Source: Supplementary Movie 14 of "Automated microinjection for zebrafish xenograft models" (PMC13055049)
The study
The authors built a robot that injects dyes or human cancer cells into anaesthetised zebrafish larvae lying randomly on an agarose plate. It uses cameras, a rotating needle and trained image recognition, and is tested at three body sites.

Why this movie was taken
It documents the fully automated mode aimed at the hindbrain ventricle, with the dye phenol red. Larvae are mainly 2 days post-fertilization in this study (1-day larvae were also tried for this site); the age and fish line are not stated for this movie. The intended needle start is outside the hindbrain, between the eye and the otic vesicle. It is a recording of the robot's touch screen: a live camera view sits inside the interface, with buttons, a status message at top right and camera read-outs. There is no fluorescent marker; phenol red is a coloured dye that shows where injected liquid is. The number at top left is not explained. No scale bar or elapsed clock is visible in the supplied frames.

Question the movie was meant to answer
Can the robot find a larva, place the needle and inject by itself, and where does the dye go?

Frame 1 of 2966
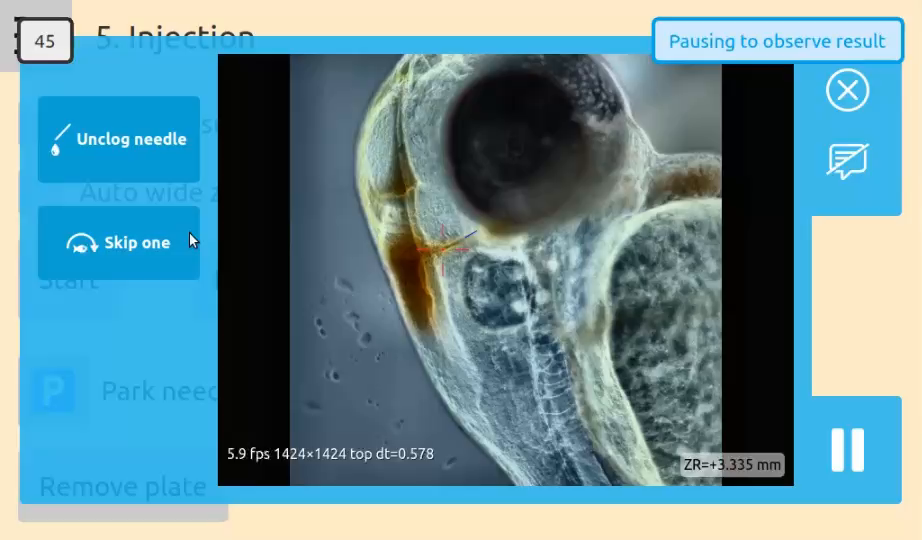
The system is the brain ventricle network of a living zebrafish larva, lying on its side with the large eye, the otic vesicle behind it and the yolk in view. The neuroepithelium encloses connected forebrain, midbrain and hindbrain cavities filled with cerebrospinal fluid. From other work, the hindbrain ventricle is the widest of these, opening under a thin roof, and it narrows at the midbrain-hindbrain boundary; cells joined by tight junctions help retain its fluid. That makes it a natural pocket for dye or tumour cells, and the experiment asks whether a robot can reach it through the side of the head and where the liquid then goes.

The movie opens after an injection, with the robot pausing to observe. Phenol red already fills a sharply bounded, elongated pool along the back of the head, tapering toward the trunk, as expected for the hindbrain ventricle. More dye lies farther forward, probably in the midbrain ventricle, joined by thin lines, so liquid likely passed through the boundary constriction. A faint streak runs from the pool toward the gap between eye and otic vesicle, probably marking the needle's path or a little backflow. The surrounding brain looks largely free of dye, but one still cannot show whether the pool is stable or the heart is beating.

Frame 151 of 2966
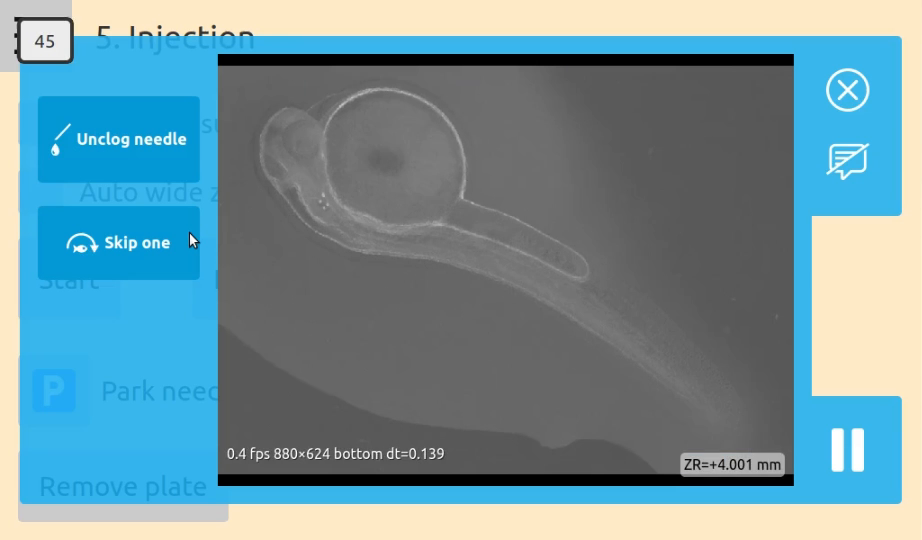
The injected larva leaves the close-up view after a brief inspection and probably appears only once more, small, lying in its wet patch, so how long its ventricles hold the phenol red remains untested. The robot has withdrawn the needle and searched the plate, and now frames a larva lying on its side in a shallow film of liquid. That film probably keeps the skin wet while surface tension and anaesthesia help hold the animal still.

This is probably a new, uninjected larva, because it lies in a differently shaped patch, but the monochrome view from below cannot rule out dye. Its large round yolk and tapering yolk extension show that it still lives on maternal reserves. The eye, and bright specks behind it that are probably otoliths of the paired ears seen through transparent tissue, bracket the side of the hindbrain and could guide needle placement. The eye looks paler than the first larva's, which may reflect lighting, less pigment or a younger stage.

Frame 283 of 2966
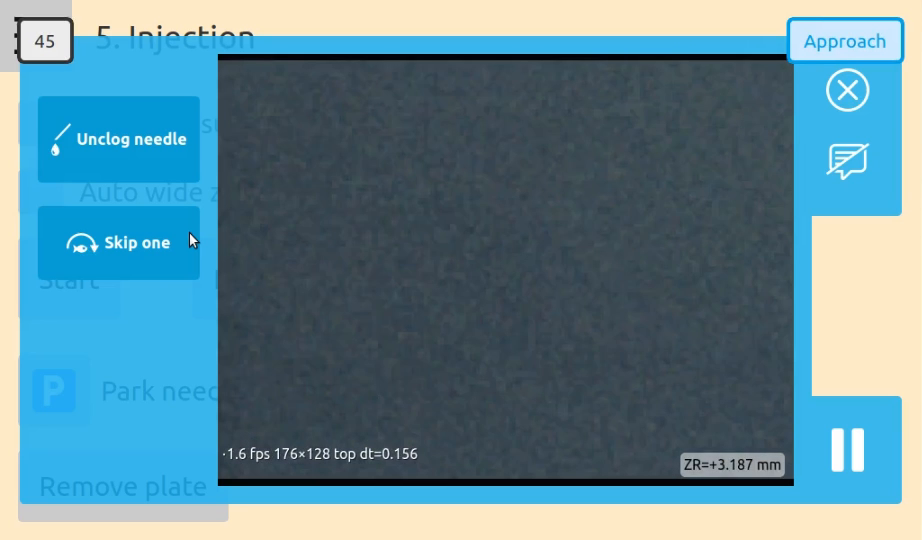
The larva stays passive while the robot prepares to inject it. In the repeated views from below, its trunk and yolk extension keep the same posture, with no tail flick or head turn; the whole animal only shifts slightly together, and focus drifts. That fits effective anaesthesia. New images arrive several times a second, so a sustained movement would have shown, but a brief twitch could still be missed. No beating is evident, although the heart is too small and faint in this view to judge, so viability remains untested.

About four bright specks lie clustered behind the eye. A zebrafish ear at these stages usually holds two otoliths, so these are probably both ears seen almost superimposed through the transparent head. The larva would then lie close to true profile, with one side of its hindbrain facing the needle.

The robot next aligns the needle tip with its target mark from above, then begins its approach, with the height reading falling from 4.000 to 3.187 mm. No anatomy is recognisable in the present view, and neither skin contact nor dye release is visible.

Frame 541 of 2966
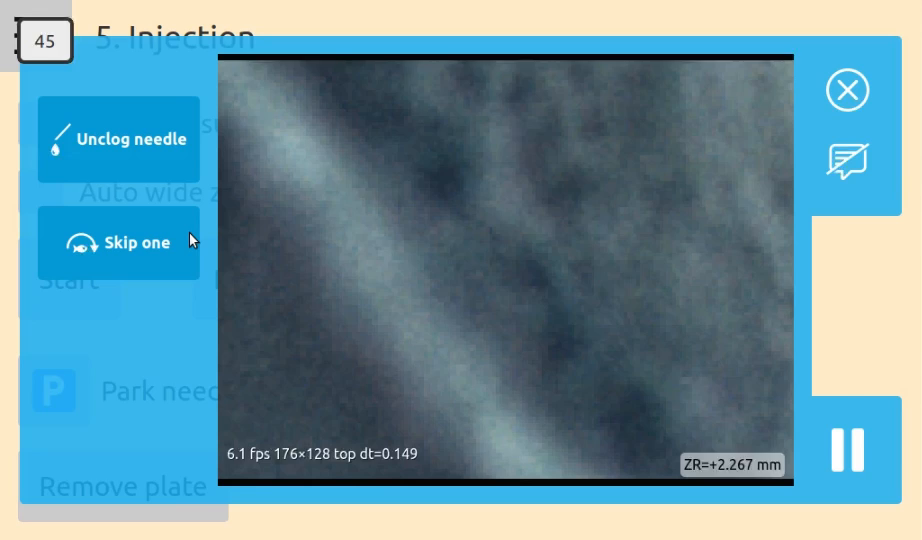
The larva remains passive while the robot searches for the height of its tissue, a step that matters because the hindbrain ventricle is a shallow target and the larvae lie at different angles. As the height reading falls from 3.187 mm, a textured body edge emerges from blur, is sharpest at about 2.28 to 2.25 mm, and has softened again by 2.239 mm. The reading then rises to 2.267 mm, close to the sharpest plane, while the soft picture appears to be held. The robot has probably overshot the surface and returned to it, and the apparent broadening of the edge is defocus rather than tissue swelling.

The bright, uneven rim is probably the skin, in other work a two-layered epithelium at this age, bending light where it meets the liquid. The mottling inside could be brain tissue, pigment cells or refraction; without the eye or ear in view, the exact region is uncertain. The outline holds its position and angle, with no sign of a flinch. No needle, indentation or phenol red is recognisable, so this descent looks like surface-finding, with penetration still ahead.

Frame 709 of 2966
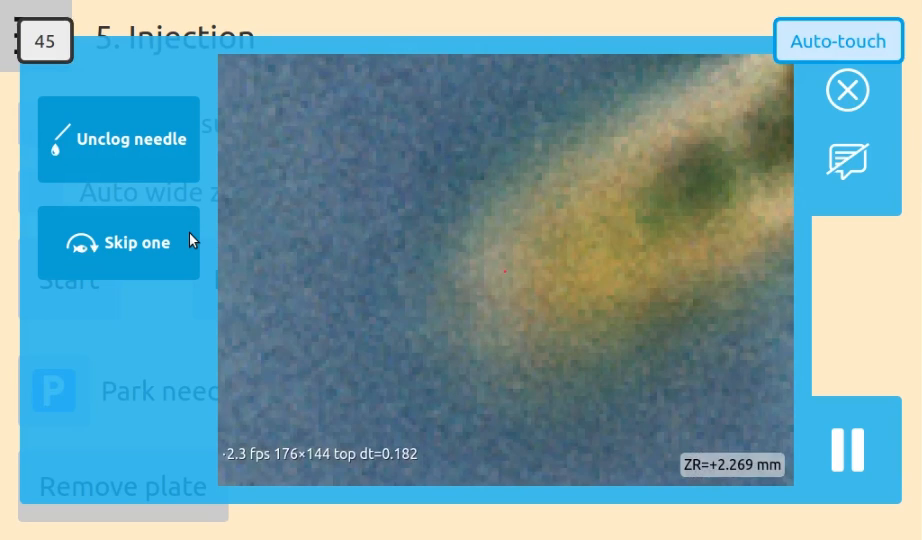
The robot has settled on a lateral route into the brain, and the larva's own anatomy now explains it. The focused head lies between eye, ear and granular yolk. Along the back, a pale wedge bounded by a dark curved band is probably the front of the hindbrain ventricle and its neuroepithelial wall, with no obvious dye. This supports an uninjected larva and identifies the earlier uncertain edge as probably skin along the back of the head.

The target moves from this skin to the tissue between eye and otic vesicle. The head shifts as a unit without bending, which points to repositioning, not a body movement. From the side, the needle could reach fluid while sparing the thin roof.

The translucent eye has little melanin, consistent with a younger stage, a pigment mutant or pigment suppression.

"Auto-touch" then begins. The blurred tapered object is probably the needle tip; its yellowish tint may be phenol red inside, but neither skin contact nor dye release is demonstrated.

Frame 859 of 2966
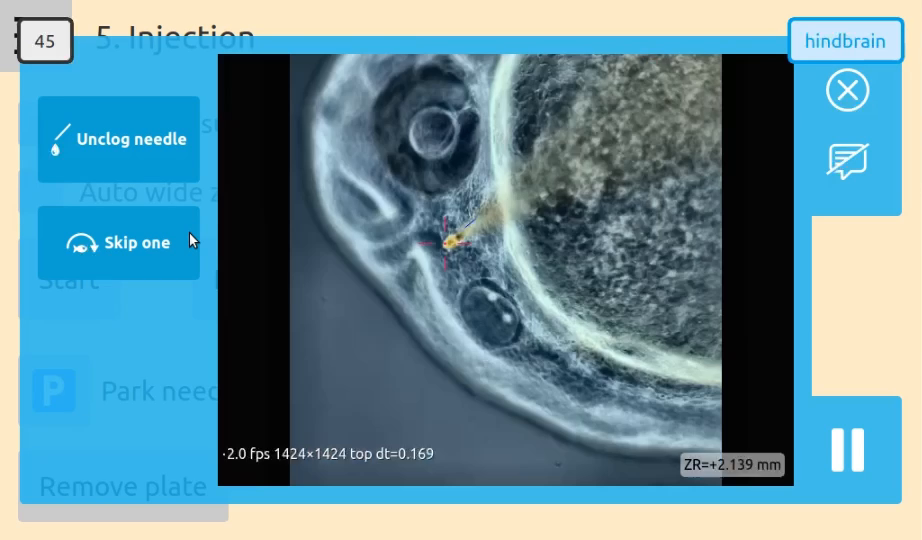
The needle has probably reached the skin over the side of the hindbrain, with no visible sign that it has released dye. The height reading falls from 2.269 to 2.139 mm in small, steady steps of about 0.01 mm, and mottled tissue starts to show behind the tip. The status then changes from "Auto-touch" to "hindbrain", and at that same step the tip's tinted outline broadens abruptly, by roughly a third, and then stays constant. The wet film over the skin probably jumps onto the glass at contact; escaping dye should keep spreading.

The wider view shows the tip sharp between eye and otic vesicle, near the folded walls probably marking the midbrain-hindbrain boundary, while the shaft blurs as it slopes up over the yolk. Tinted liquid remains confined to the needle, and no dye pool is evident in the ventricle.

The head keeps its posture. In other work, touching a larva's head excites trigeminal sensory neurons and can trigger escape [PMC6449028]; anaesthesia, probably by blocking sodium channels, would suppress this. These sparse views could miss a brief twitch.

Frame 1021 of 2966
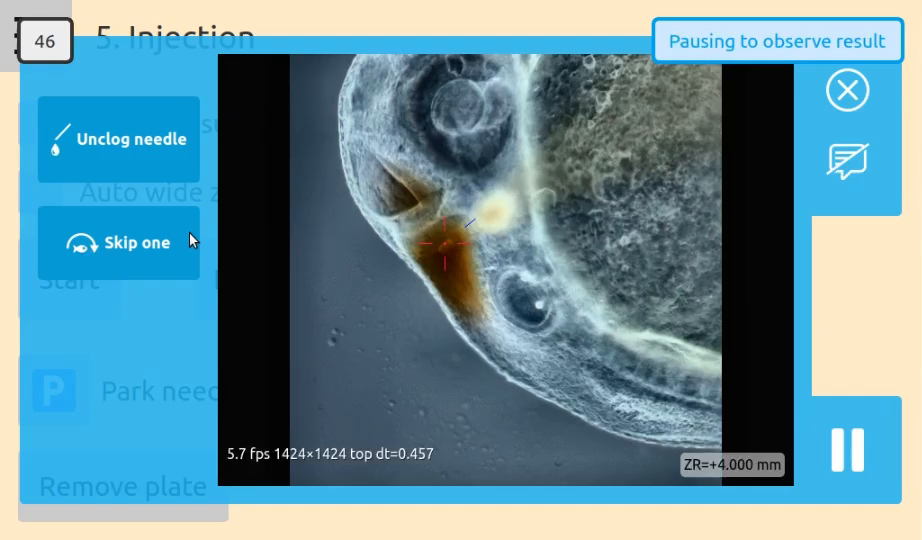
The larva's hindbrain ventricle has been entered and filled with phenol red. As the height reading falls from 2.139 to about 1.97 mm, bright folds converge on the needle tip, probably skin and neuroepithelium dented and dragged before giving way. The tip then lies closer to the back of the head, fitting advance into the cavity. The reading eases back to about 2.04 mm, still with no dye pool. In a companion recording of this robot, a set withdrawal comes before each pressure pulse, so the step is probably planned, although it may also relieve the dent.

Dye next appears as a hindbrain pool tapering beside the otic vesicle, plus a separate wedge. The wedge exactly fills an outlined cavity that was already visible before injection, probably the midbrain ventricle. This reproduces the first larva's pattern. In other work, cerebrospinal fluid moves mainly from the forward ventricles into the hindbrain, with little return [PMC4915066], so dye going forward probably reflects injection pressure. The filling itself falls between views. The walls appear to retain most of the dye, and the head does not visibly swell.

The needle then starts to withdraw, with the reading at 4.000 mm while the picture still shows it in place, so post-withdrawal leakage is untested.

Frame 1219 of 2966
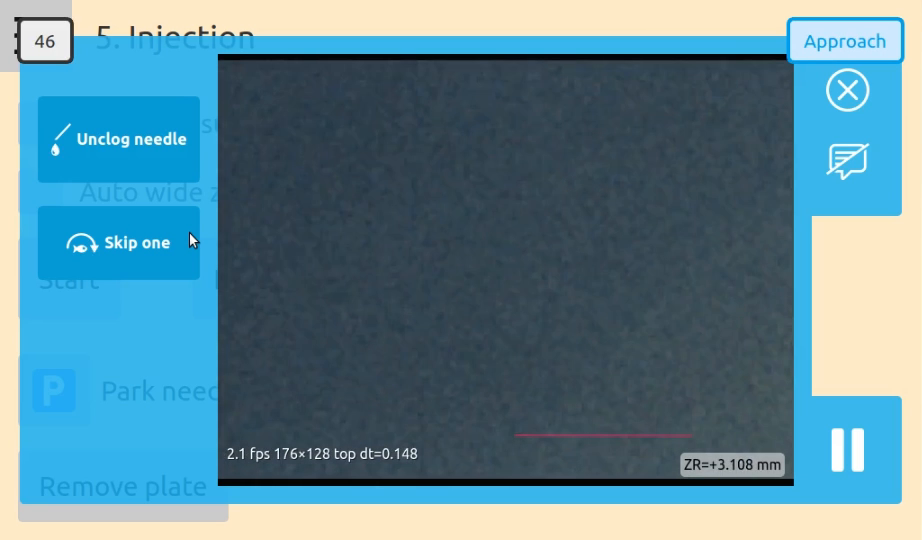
The next larva is probably being lined up while it lies passive, its ventricles still supplying the cavity the needle must find. First, the needle appears alone over clear background, with phenol red still in its tip and no escaping plume, so it is free of tissue and still loaded. The first plate view then shows the larva just injected, lying in its wet patch in the same position and posture as before injection. Penetration and filling therefore caused no lasting movement, but the view is too small to show dye or a leak at the puncture.

Other larvae rest in separate patches of liquid, which fits wet skin and surface tension helping hold them in place. One larva, in near profile with paired otoliths behind the eye, keeps the same posture across repeated views. Its thin pericardial outline between head and yolk marks where the heart lies, but no beat is resolved there. A dark strip along the hindbrain could be fluid-filled ventricle or dye in this monochrome view, so its uninjected status is inferred.

The approach has begun at 3.108 mm, with no tissue in view yet.

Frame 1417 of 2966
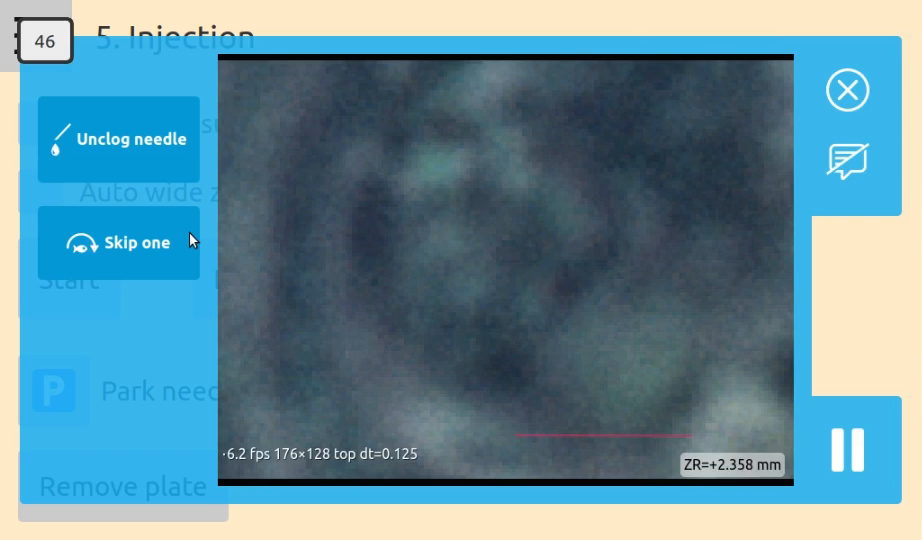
The next larva's head is entering the depth searched by the robot, and its tissue gives optical structure where clear liquid or air gave almost none. The view stays nearly featureless as the height reading falls from 3.108 to 2.538 mm. Curved bands and a bright ring emerge by 2.458 mm, followed by mottled tissue at 2.368 mm.

The rounded structure changes from a ring to a compact glow, then a broader, dimmer patch. It is probably an otolith: the field is small, and the ring is only about a fifth of its width, close to an otolith and much smaller than the lens or whole ear in the second larva's wide view. Its calcium carbonate would bend light strongly as it passes through focus. The curved bands could then be the wall of the otic vesicle, although skin or folded neuroepithelium and a liquid droplet remain possible. Focus explains the sequence better than growth or dye entry.

Between the last two steps, the tissue pattern holds its place without an evident twitch, consistent with continued anaesthesia. No phenol red pool, needle or indentation is recognisable, so penetration has not been shown.

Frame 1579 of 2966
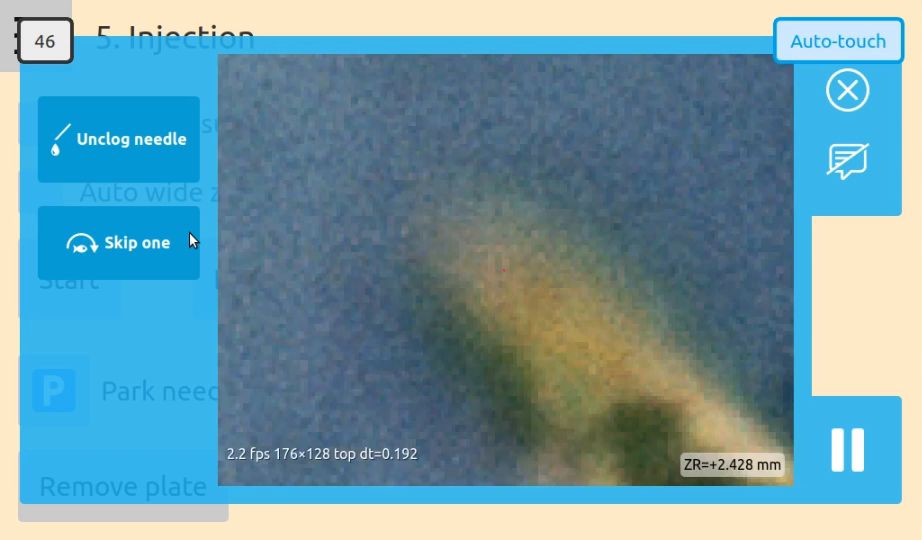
This third larva presents its hindbrain in side view, and its ear and eye guide the robot to a lateral entry point. The target first lies on the otic vesicle, which supports reading the earlier ring as an otolith. The head then shifts as a unit, without bending, placing the target in the tissue between eye and ear. Transmitted light shows about four otoliths, whereas surface lighting picks out two inside one vesicle, supporting the idea that both ears overlap.

Ahead of the ear, folded neuroepithelium probably marks the midbrain-hindbrain boundary. No dye pool is evident behind it, so this larva is probably uninjected. Its eye is dark but speckled, consistent with melanin still filling in across the retinal pigment epithelium.

"Auto-touch" begins and the needle tip appears, blurred, probably loaded with phenol red. No tissue is recognisable behind it at 2.428 mm, and neither contact nor dye release is shown.

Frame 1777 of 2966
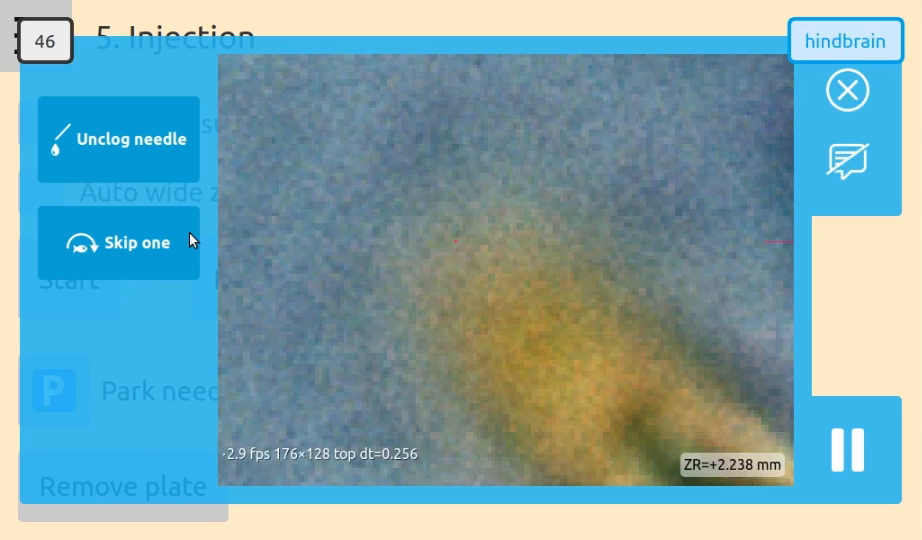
The needle has probably come to the skin over the side of this third larva's hindbrain, leaving the ventricle still to be entered. The tip descends from 2.428 to 2.248 mm, then the status changes to "hindbrain" and the height holds at 2.238 mm. Pale, uneven texture gradually replaces the plain background, probably the head coming into view, but no eye, ear or skin fold can be recognised.

At the step where the status changes, the whole picture changes more than at any earlier step, and the tip's tinted outline broadens and softens at once, then stays constant while the height holds. The second larva showed the same jump. The wet film over the skin meeting the glass explains this better than escaping phenol red, which should keep spreading, so the robot's change of stage probably does mark contact.

The stop is about 0.1 mm higher than in the second larva, which could reflect a different lie or depth of the head, making a fresh surface search worthwhile. Neither a dent nor a flinch can be judged here.

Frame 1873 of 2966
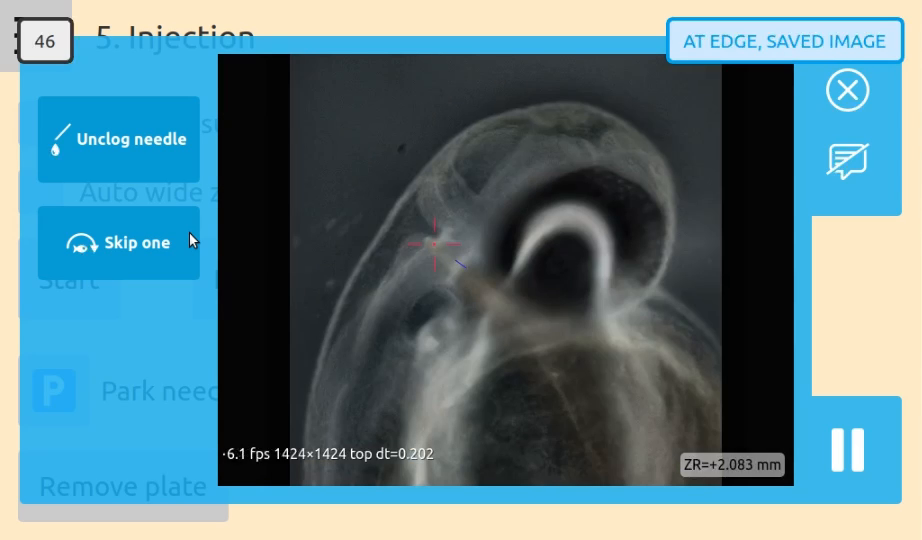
The third larva's skin and underlying hindbrain wall are probably yielding to the needle, but the ventricle shows no phenol red pool yet. The tip rests between eye and otic vesicle at 2.195 mm, supporting the earlier inference that it had reached the head. By 2.118 mm, exactly 0.12 mm below the start of this stage as in the second larva, tissue ahead of the ear brightens around the tip. That broad glow then fades at the same height, leaving pale folds converging on the tip. Local denting followed by partial relaxation or penetration could explain this, although changing focus or lighting could too, so entry is unproven.

"AT EDGE" appears at 2.118 mm; the authors' caption says the robot detects when the needle reaches the ventricle's edge. A short further push to 2.072 mm follows. A tinted patch farther back along the shaft is more likely defocused needle, or liquid where it meets skin, than dye in the brain. The bright arc over the eye appears as the illumination changes, so it probably reflects light bent at the eye surface or lens, not injury. The head keeps its posture, and the reading eases to 2.083 mm, the start of a retreat.

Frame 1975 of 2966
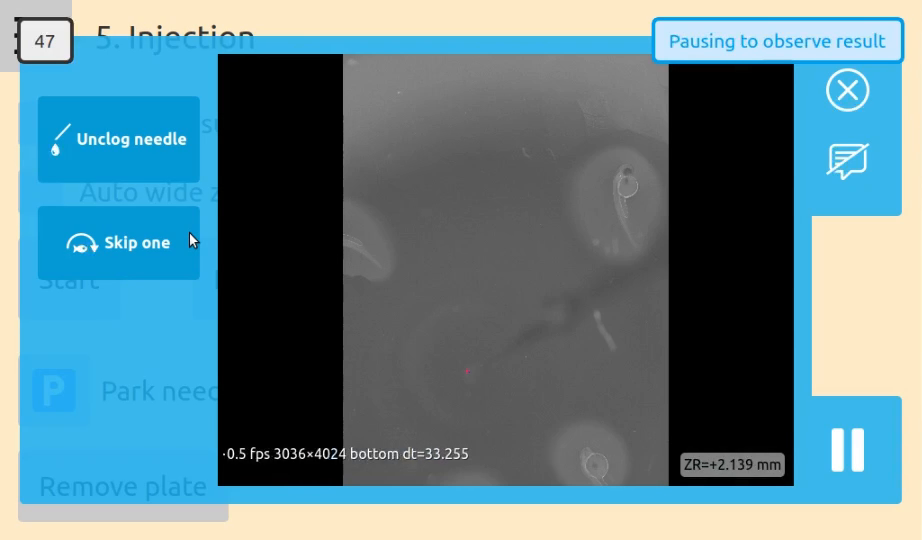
The third larva's hindbrain ventricle is now filled, which confirms that the needle had entered the cavity. The reading rises to 2.138 mm before any dye appears, the same retreat of about 0.066 mm as in the second larva, so it is probably programmed; folds still converge on the tip. Phenol red then appears as a dense hindbrain pool reaching the back of the head, with a thinner wedge filling an already outlined cavity, probably the midbrain ventricle.

The pool's rear and front edges are feathered, unlike the wedge beside it. In other work, proper ventricle fills have sharp edges and dye in brain tissue looks diffuse [PMC2791086], so some liquid may have entered or slipped along the wall, although folds in the roof could also blur it. The tint at the entry point enlarges too, probably a little dye along the needle's path. The otic vesicle stays clear and the head outline does not visibly swell.

The pool persists, blurred, as the reading reaches 4.000 mm. The patch on the shaft reappears on the bare needle, so it is not leaked dye. The first plate view then shows the injected larva in its wet patch with its posture unchanged, too small to test leakage or survival.

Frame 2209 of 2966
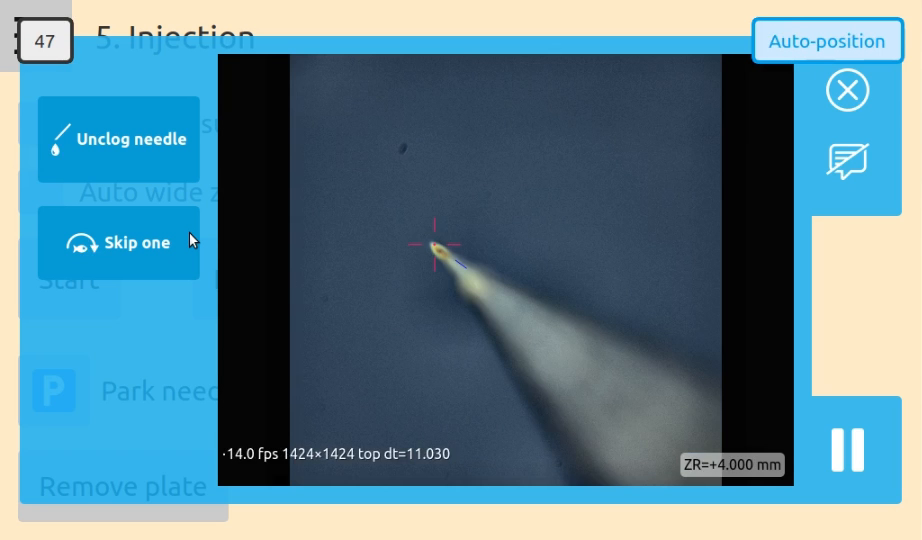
A fourth larva is now being lined up, and it stays passive while the robot prepares. After passing larvae isolated in wet patches and a bare stretch of plate, the camera settles on one lying in near profile with its trunk straight. Its posture is unchanged across repeated views and the whole animal only shifts slightly together, so the animal itself has not visibly moved. This again fits anaesthesia, though a brief twitch could be missed and no heartbeat is resolved.

The clustered specks behind the dark eye are probably otoliths of both ears. In other work these are calcium carbonate crystals on a protein matrix, which explains why they stand out without a label. The bright rim of the yolk and its extension probably marks light bending where dense, lipid-rich yolk meets its thin cellular covering.

The needle, clear of tissue at 4.000 mm, holds tinted liquid with no plume, so phenol red probably remains for this larva. Whether its ventricle is still dye-free cannot be judged.

